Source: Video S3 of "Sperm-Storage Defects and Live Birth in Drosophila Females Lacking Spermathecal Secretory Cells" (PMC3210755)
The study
The authors genetically kill the spermathecal secretory cells (SSC), gland cells lining the caps of two sperm-storage organs of female Drosophila melanogaster, before or after mating, and test what these cells do in reproduction.

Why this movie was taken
It is part of the egg-laying tests. The female's SSC were ablated before mating (Send1-GAL4 driving the cell-death protein Hid-Ala5; she also carries Send1-nRFP, a red SSC reporter). Females that had laid no egg for 24 h were gently cooled, which allows reflex egg release, and mounted in silicone to steady the abdomen. The movie shows an egg in its eggshell shortly after release, with the female's body at the right. Single colour view on a stereomicroscope (2.0x objective). By the methods, the father carried Cha-GAL4, UAS-GFP (GFP in cholinergic neurons from embryonic stage 16), but no green signal is evident in the two frames seen, which look like ordinary reflected light. No scale bar, clock or frame interval is given; many of the 201 frames are repeats.

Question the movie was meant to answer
What is the state of the egg from such a female, and does anything in it move or change?

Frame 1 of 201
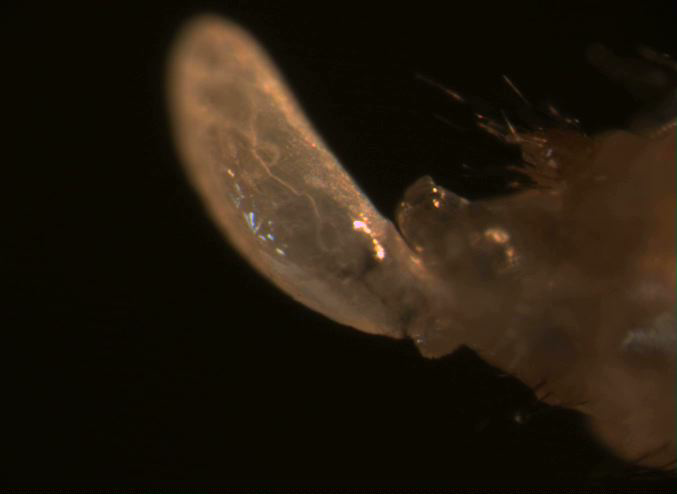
A mated *Drosophila* female has released an egg, which still rests against the tip of her abdomen. Normally an ovulated egg enters the uterus and is fertilised there by sperm from the seminal receptacle and paired spermathecae. It is usually laid soon afterwards, so most of embryogenesis, roughly a day at 25 °C, happens outside the mother. The spermathecal secretory cells release their products into the spermathecae. This female lost those cells before mating, and she had laid nothing for 24 h, so the test is whether an egg was held inside her and what became of it.

The egg appears to hold an advanced embryo or a larva close to hatching, rather than the uniform yolk of a newly fertilised egg. Through the eggshell, a fine, winding pale tube with side loops runs along the interior, amid darker and paler regions that suggest formed tissues. The tube is probably a trachea, though a Malpighian tubule is possible. Such organisation implies fertilisation, and probably many hours of development in the uterus before release, so egg-laying, rather than early development, would be what failed. The shell looks largely intact, with no larva outside it. One frame cannot show whether the animal is moving or alive.

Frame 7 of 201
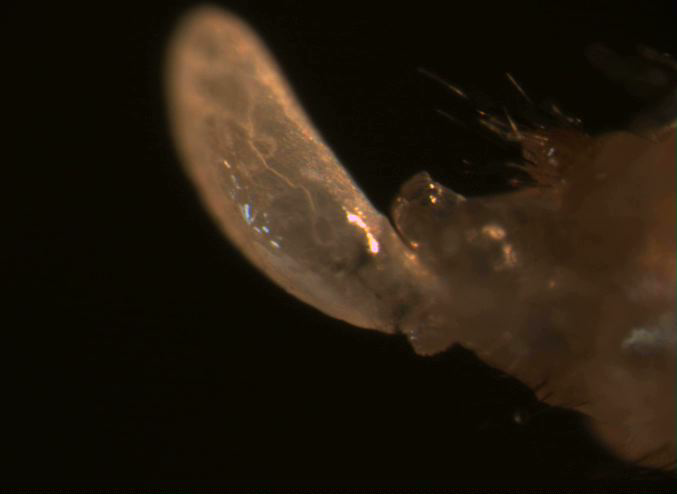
The embryo shows no clear movement of its own over this short interval. The winding tube, its side loop and the neighbouring tissue keep nearly the same arrangement, and they shift together with the eggshell. The egg and the adjoining tip of the ovipositor move slightly more than the abdomen farther forward, so the mother's terminal segments may be flexing weakly and carrying the egg. Settling of the mount could do the same.

The stillness does not show that the embryo is dead. In other *Drosophila* embryos, muscle twitching and peristalsis late in embryogenesis come in bouts separated by pauses, and this female had also been cooled, which could slow her offspring. The persistent tube still supports formed internal organs. If it is a gas-filled trachea, the embryo would be close to hatching, because the airways normally fill only in the last hours before it. Its identity remains uncertain.

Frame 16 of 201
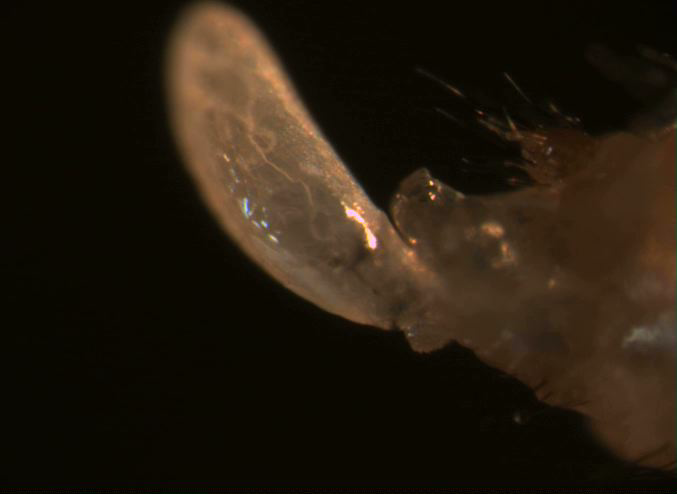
The mother's terminal segments shift slightly again and carry the egg with them, while the embryo still shows no clear movement of its own. The tissues stay almost still at first, then the egg and ovipositor tip swing a little together late in the interval, with the forward abdomen nearly stationary. That timing fits a brief contraction of the mother's abdominal or ovipositor muscles better than slow settling of the mount, although a small disturbance could look the same, and repeated frames make the true speed uncertain.

Inside the shell, the winding tube travels with the egg and keeps its main bends, and its side loop keeps its shape and size. The embryo's tissues therefore give no sign of their own muscle activity here. The egg remains attached at the ovipositor, with no sign of hatching, so whether the embryo is alive is still open.

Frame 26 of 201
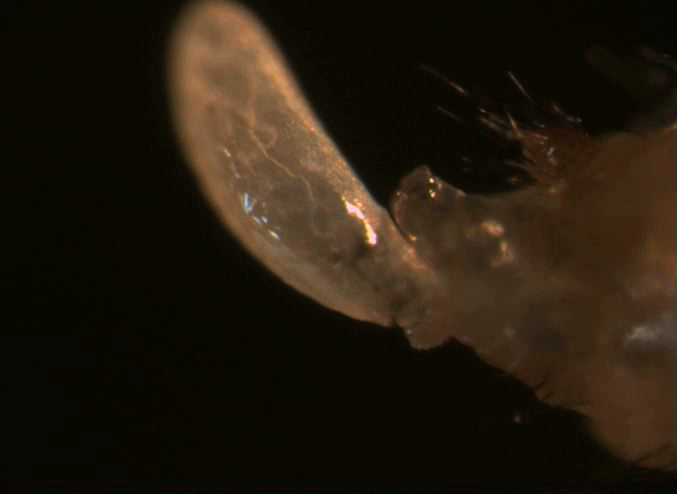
The mother's terminal segments carry the egg farther outward, and the embryo rides along without a movement of its own. The egg keeps lifting through the interval and tilts a little more, its free end travelling farther than its held end, as a pivot at the ovipositor predicts. The ovipositor edges outward with it, whereas the bristled segment and the forward abdomen barely change. A slow rise in the tone of her ovipositor muscles could do this, but so could settling of the mount, because the movement is steady and in one direction.

Inside the shell, the tube keeps its bends from end to end and the side loop keeps its shape, so the tissue around them is not visibly contracting. A pause between bouts of embryonic movement, the effect of cooling, or death would each look like this. The egg remains held at the ovipositor, with no sign of hatching.

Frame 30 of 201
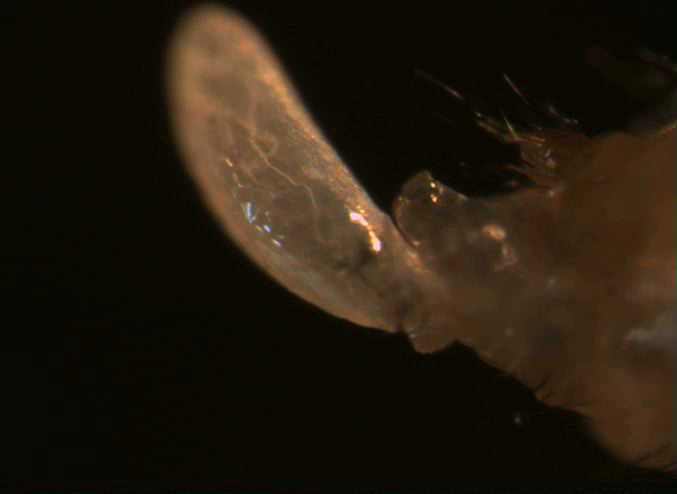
The mother's terminal segments make the clearest movement so far, and it carries the egg about half-way back to where it began. The ovipositor draws back toward the abdomen with the egg, whose free end drops by nearly 3% of the egg's length, while the bristled segment beside it tips toward the egg and the forward abdomen stays put. Parts of one body moving in different directions point to active contraction of her abdominal or ovipositor muscles and argue against simple drift of the mount. She is not pushing the egg out here.

The embryo simply follows its shell. The tube, its side loop and the nearby pale tissue keep their shape and their places in the egg even during this fairly large swing, so the mother's movement accounts for all the displacement. There is still no sign of embryonic contraction and no hatching.

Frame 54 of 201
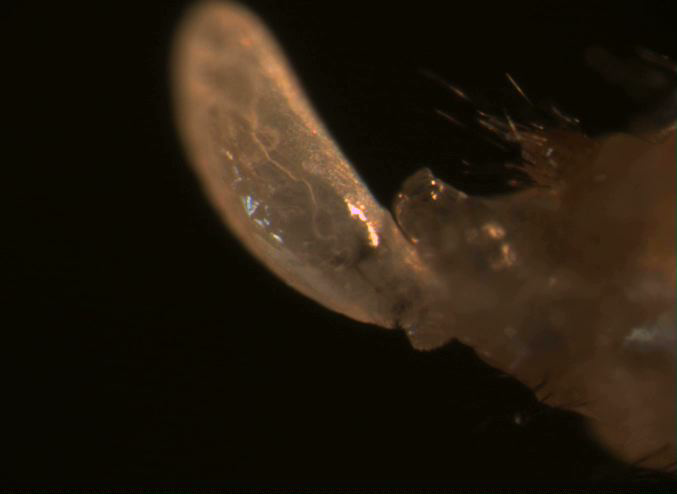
The mother's terminal segments keep flexing weakly and tilt the egg, while the embryo inside still makes no convincing movement of its own. The egg first settles almost back to its starting position, then lifts again in steps, its free end rising about 3% of the egg's length and tilting toward her body by the end. The bristles beside the ovipositor change their spread meanwhile, and the forward abdomen stays nearly still. Weak contraction and relaxation of her abdominal or ovipositor muscles probably continue, but they neither expel the egg nor draw it back in.

The tube keeps its bends and side loop throughout, without a wave travelling along it or a sustained shortening. Late in the interval the shell's surface texture slides one way while all the deeper tissues slide slightly the other way together. That is what a small roll of the egg would do, and it needs no embryonic muscle. The embryo's tissues look organised and the shell remains closed, but whether it is alive is unresolved.

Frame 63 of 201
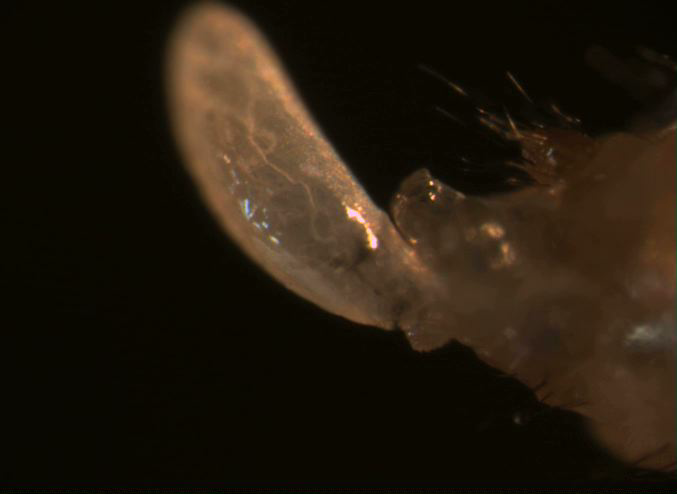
The egg swings a little on its attachment at the ovipositor, carrying the embryo with it. The egg's free end moves away from the mother's abdomen while its held end stays put. The ovipositor lobe and the neighbouring bristled segment barely shift, so this interval gives little sign of the broader flexing of her terminal segments seen earlier. Small contractions of muscle around the gonopore could tilt the egg, but passive settling, or the embryo pressing on its shell, would look much the same.

Inside, the tube, its side loop and the nearby pale tissue travel farther the farther they lie from the attachment, as expected if the whole egg pivots. The lower end of the tube shows its terminal hook somewhat more clearly, but a slight tilt or focus change could reveal it. The tissues therefore give no good evidence of independent contraction here. The shell stays closed, and the embryo's viability remains unresolved.

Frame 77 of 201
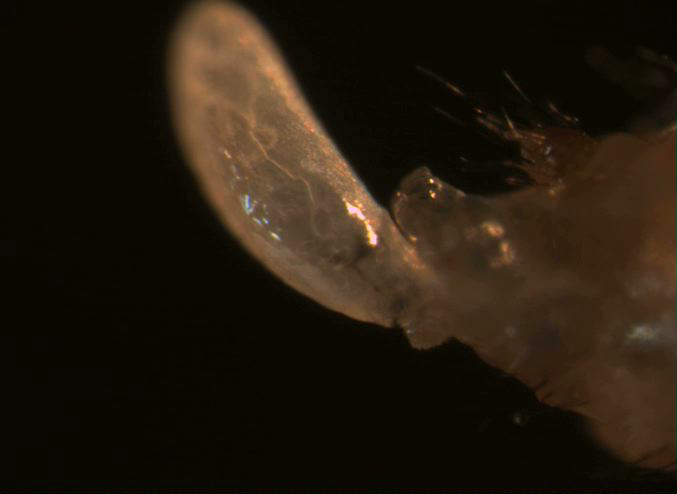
The mother is probably still flexing her terminal segments weakly. The embryo rides along without a clear movement of its own. The egg and the ovipositor lobe shift slightly outward together, then return, and by the end the egg's free end has swung a little back toward her body. Meanwhile the bristled segment tips slightly toward the egg, although the attachment hardly changes position. This reversal of the previous swing fits brief contraction and relaxation of abdominal or ovipositor muscles better than one-way settling, which I had left open, though small disturbances of the mount could still contribute.

Inside the shell, the tube keeps its main bends and side loop, and moves with the neighbouring pale tissue. Its lower hook looks somewhat fainter, but with no wave or sustained shortening, a change of tilt or focus explains that as well as muscle activity would. The egg is neither expelled nor drawn back, the shell stays closed, and the embryo's viability remains unresolved.

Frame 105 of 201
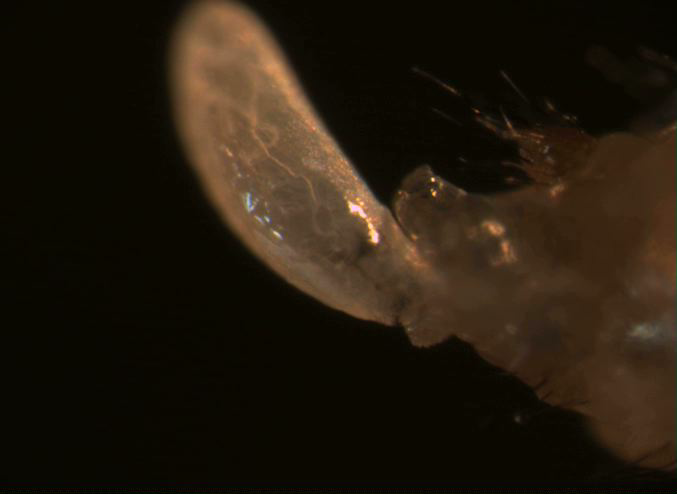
The embryo again makes no convincing movement of its own, while the mother's terminal segment flexes and slowly relaxes. Early in the interval the bristled segment tips away from the egg, then drifts gradually back toward it and ends slightly farther over than before. The egg and ovipositor lift a little, settle and lift again meanwhile, with the forward abdomen almost still. A change in tone of her abdominal muscles would move one segment this way, whereas drift of the whole mount should carry all the parts together.

Inside the shell, the tube keeps its bends and its side loop in nearly the same place relative to the surrounding tissue. No wave of shortening passes through the body. The egg stays held and unhatched. A pause between bouts of activity, the lingering effect of cooling, or death could each explain this stillness.

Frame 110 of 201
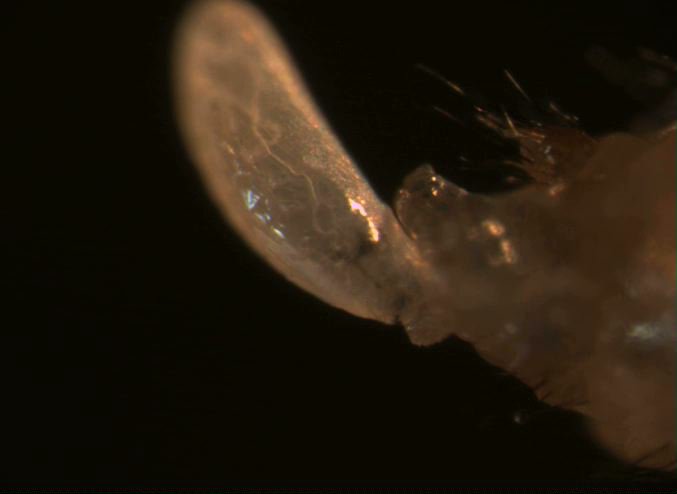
The mother's terminal segment relaxes back and the egg swings slightly toward her body, rolling a little as it goes, while the embryo is carried along. The bristled segment tips away from the egg, undoing part of its drift in the previous interval, while the ovipositor lobe and forward abdomen hardly move. That return supports a contraction and relaxation of her abdominal muscles.

Inside the shell, the tube and the pale tissue beside it ride with the egg, moving farther toward its free end, as a pivot at the ovipositor predicts. The deeper tissues all slip slightly to one side while the shell's texture slips to the other, and the glints on the shell change, which is how a small roll appears through a transparent shell. The side loop keeps nearly the same size and shape. Nothing here needs embryonic muscle; the egg remains held and unhatched.

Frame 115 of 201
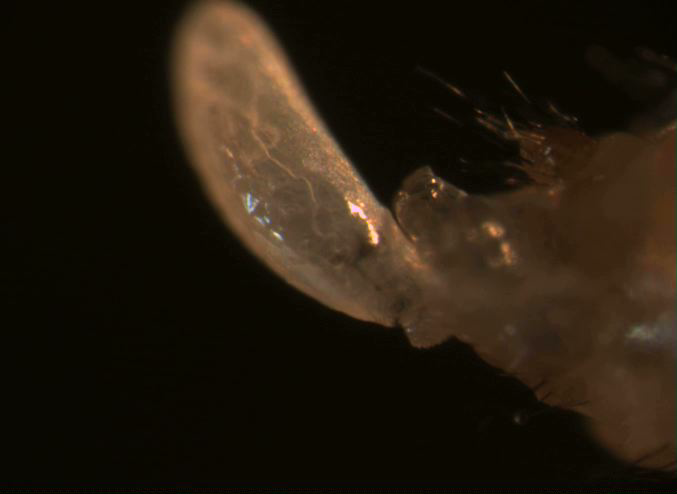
The egg swings back slightly away from the mother's body, undoing its last movement, and the embryo rides with it without a convincing movement of its own. Her bristled segment and ovipositor lobe hold almost still, so this swing does not come with the segment flexing seen earlier. Small muscles around the gonopore could be relaxing, but elastic recoil at the attachment or a small disturbance of the mount would look the same.

Inside the shell, the main tube keeps its bends, the side loop keeps its shape, and both move with the pale tissue beside them. The deeper tissues slip partly back as the egg's small roll reverses. The organised tissues persist, the egg stays held and unhatched, and its viability is still unresolved.

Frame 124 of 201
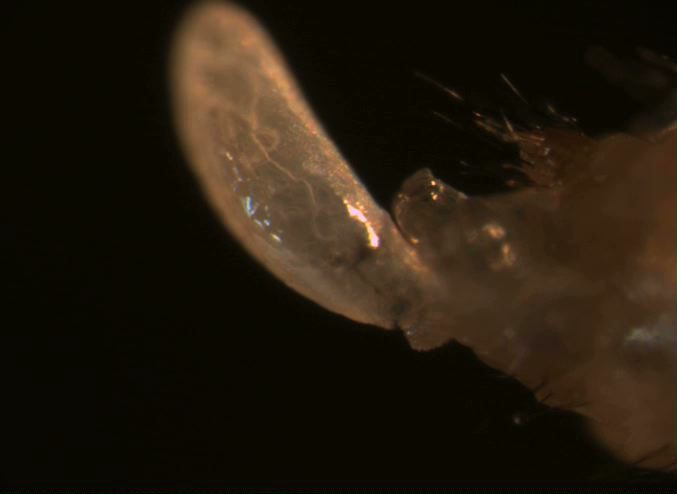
The egg settles slightly and rolls back a little, and the mother's terminal segment makes another weak flex, while the embryo makes no movement of its own. The egg drops by a small step in each half of the interval, carried by the ovipositor, and the bristled segment tips slightly toward the egg. A weak contraction of her abdominal muscles fits the tilt of that segment, although steps this small could also come from the mount.

Inside the shell, the upper tube, side loop and pale tissue slip very slightly relative to the shell's texture, together and to one side. Structures at different depths do this when an egg rolls, so it is not evidence of embryonic contraction. No contraction wave crosses the embryo, and it remains held and unhatched, so life is not shown.

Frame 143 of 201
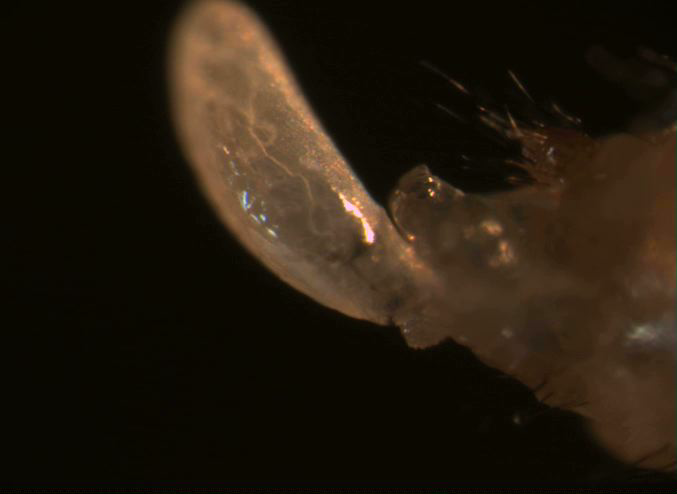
The mother's terminal segments relax clearly from their last weak flex early in this interval, then she and the egg settle toward stillness. The bristled segment tips away from the egg first, one of its larger movements so far. The ovipositor lobe and egg then edge outward together while the forward abdomen hardly moves. Different parts moving in sequence and in different directions fit a change in tone of her abdominal and ovipositor muscles better than drift of the mount. The outward shift is small and the egg stays held, so this is not effective expulsion.

The embryo is carried along without a convincing movement of its own. The tube, its side loop, its lower hook and the dark-edged tissue near the ovipositor keep their form and follow the shell, including through the quiet later phase, when an independent twitch should stand out best. Organised tissues persist, but viability remains unresolved.

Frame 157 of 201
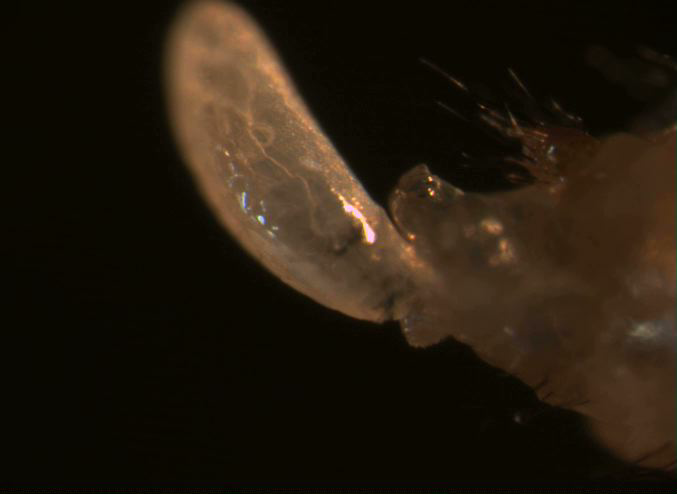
The embryo moves part of its body inside the shell, the first clear sign that it is alive. Late in the interval, the dark-edged tissue near the ovipositor, the thin dark seam running from it and the dark material at the held end all draw back toward the interior of the egg, by about 2–3% of the egg's length (roughly 10 µm for an egg near 0.5 mm). The seam blurs as it goes. The tube's lower hook is pulled only a little, and the tube's middle, its side loop and the shell's edges keep their places, so the movement is strongest near the held end and fades away from it. *Drosophila* eggs normally emerge posterior end first, so the held end is probably the head. Contraction of head, pharyngeal or body-wall muscles could draw it in, and the dark material could be mouthparts, though that is a guess.

The egg's free end swings slightly away from the mother at the same time, but a tilt or roll should also displace the tube and the shell's texture, which it does not. A squeeze at her gonopore could push tissue this way, yet her ovipositor and bristled segment hardly move. The egg remains held and unhatched.

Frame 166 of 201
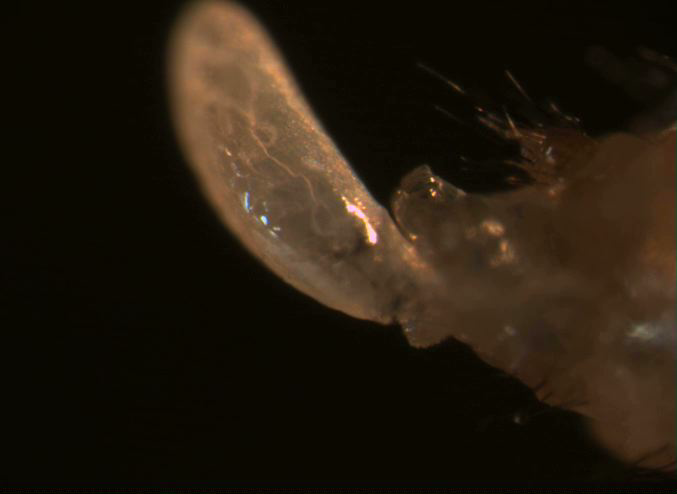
The embryo relaxes from its contraction. The dark-edged tissue near the ovipositor slides back toward its resting place early in the interval, the seam beside it reappears, and the dark material at the held end moves most of the way back. The lower hook of the tube returns as well. Tissue that pulls in and then returns, while the shell, the side loop and the middle of the tube keep their places, is what muscle shortening and relaxing would produce, so this strengthens the case that the embryo is alive. It is one brief local movement, not a wave along the body. In other *Drosophila* embryos, movement late in development also comes in bouts separated by pauses (PMC11175612).

The mother's bristled segment tips gradually toward the egg meanwhile, while the ovipositor lobe draws slightly back and the egg's free end swings toward her body. These differing directions suggest another weak contraction of her abdominal or ovipositor muscles. She might squeeze the held end, but the rest of the embryo is not pushed along, so embryonic muscle is the better explanation. The egg stays held and unhatched.

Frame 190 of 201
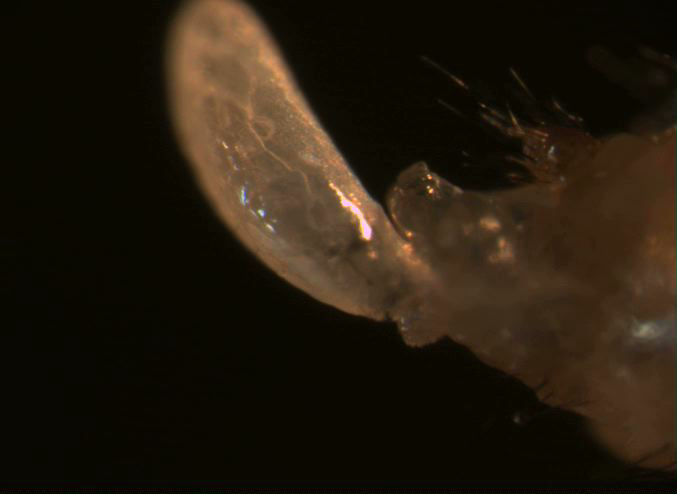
The embryo's tissue near the ovipositor finishes settling back into its resting position early in the interval, then lies still. The dark material at the held end edges the last short way back, the seam sharpens, and the dark-edged patch stays where it was before the contraction. No second contraction follows, as expected of a pause between movements, although the length of the pause cannot be timed here.

The mother's terminal segments probably relax from their last weak flex. The bristled segment tips away from the egg, whereas the ovipositor lobe and egg edge outward together and the egg tilts slightly more toward her body, with the forward abdomen nearly still. These opposite directions fit a change in tone of her abdominal and ovipositor muscles better than drift of the mount. She still neither expels the egg nor draws it back. The tube keeps its main bends and side loop and travels with the egg, which remains unhatched.

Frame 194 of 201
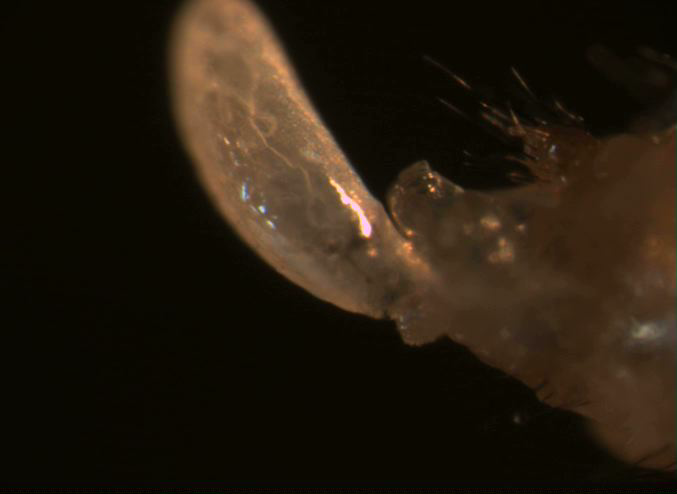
The egg continues to lift and tilts slightly more toward the mother's body, and the embryo is carried along without a further movement of its own. The mother's ovipositor lobe and bristled segment hardly shift, so this brief movement gives little sign of her wider segment flexing. A small change in tone of the muscles around the gonopore could tilt the egg, but elastic recoil at its attachment would look the same.

Inside the shell, the tube, its lower hook and the dark patch near the ovipositor stay in place relative to the shell, so the embryo remains in the rest that followed its contraction. The branches meeting beside the side loop are a little clearer. Branching fits a trachea, though Malpighian tubules also join in pairs, so the tube's identity stays open. The embryo remains organised, held and unhatched.

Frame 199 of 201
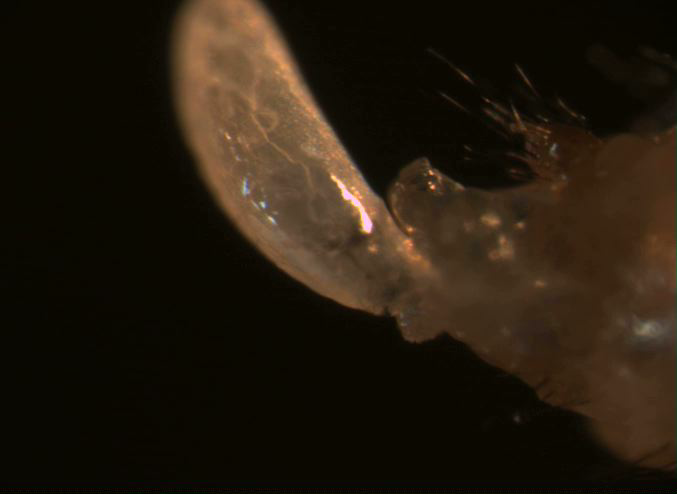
The mother's terminal segments lift slightly, carrying the egg with them, and probably reflect another weak change in abdominal muscle tone. The ovipositor lobe, the egg's attachment and the bristled segment all edge in the same direction while the forward abdomen stays nearly still. The bristles also tip a little away from the egg. She neither expels the egg nor draws it back.

Inside the shell, the embryo's tube keeps its bends, and the tissues around it move with the egg, apart from the slight sideways slip that a small roll produces. No second contraction appears. Near the movie's end, the embryo remains organised, held and unhatched. Its one local contraction and recovery earlier, together with these formed tissues, supports a living, late-stage embryo that developed inside the mother after egg-laying failed. Whether it could hatch and survive is not shown.

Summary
Normally a *Drosophila* egg is fertilised in the uterus and laid soon afterwards, so most embryogenesis happens outside the mother. In this female, whose SSC were killed before mating, the released egg already holds an advanced embryo at frame 1, with a branched, winding tube and dark material near the held end. Development therefore probably went on inside her while laying failed.

Her terminal segments flex weakly and repeatedly, most clearly around frames 30, 82 and 129. The bristled segment and ovipositor sometimes move in different directions, which suggests muscle activity. Over the whole movie the ovipositor and egg also creep outward by about 6% of the egg's length, and the egg tilts by about 5°, so settling may contribute. The egg is neither expelled nor drawn back.

The embryo is mostly carried with its shell, and its tube and side loop keep their shape throughout. It moves by itself once: between frames 147 and 157 the tissue near the held end draws back into the egg by about 2–3% of the egg's length, and it returns between frames 157 and about 176. No hatching occurs.

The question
The movie largely answers the question. The egg is not newly fertilised: it contains organised tissues of an advanced embryo or near-hatching larva in a closed shell, visible from frame 1 onward.

Something in it does move. After the egg's own swing is discounted, the tissue near the held end pulls in and returns while the shell, the middle of the tube and the side loop stay in place. A roll or tilt would shift those too, as it does at frames 54 and 110. Embryonic muscle is the best explanation, so the embryo was very probably alive. Pressure from the mother's gonopore on the held end is less likely but not excluded, because that end is partly hidden. Survival, and the ablation as the cause, cannot be judged without hatching and control females.

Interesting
First, the embryo makes one brief, local contraction and is otherwise still. Late *Drosophila* embryos normally move in bouts separated by pauses (PMC11175612), so this may be one event of such a pattern, or movement slowed by cooling, or a weakened embryo. I am fairly confident of the movement, less of which muscles made it. Longer imaging at a known rate with a muscle calcium reporter, using the shell as reference, would test this.

Second, the mother flexes without expelling the egg. Her contractions may be too weak or uncoordinated, or the egg may be gripped at the gonopore; cooling and mounting could also cause this. I am fairly confident of the flexing, not of the reason. Recording abdominal and uterine muscle in ablated and control females, cooled and uncooled, would help.

Third, dark material lies at the held end, probably the head because eggs normally emerge posterior end first, and it moves in and out with the contracting tissue. Mouthparts would do this, and in other embryos the head skeleton darkens before the tracheae fill with gas (PMC4736026). Gut contents or damaged tissue remain possible, so my confidence is low to moderate. Dechorionating such eggs, staging the embryos by mouth hooks and tracheal filling, and scoring hatching would settle it.

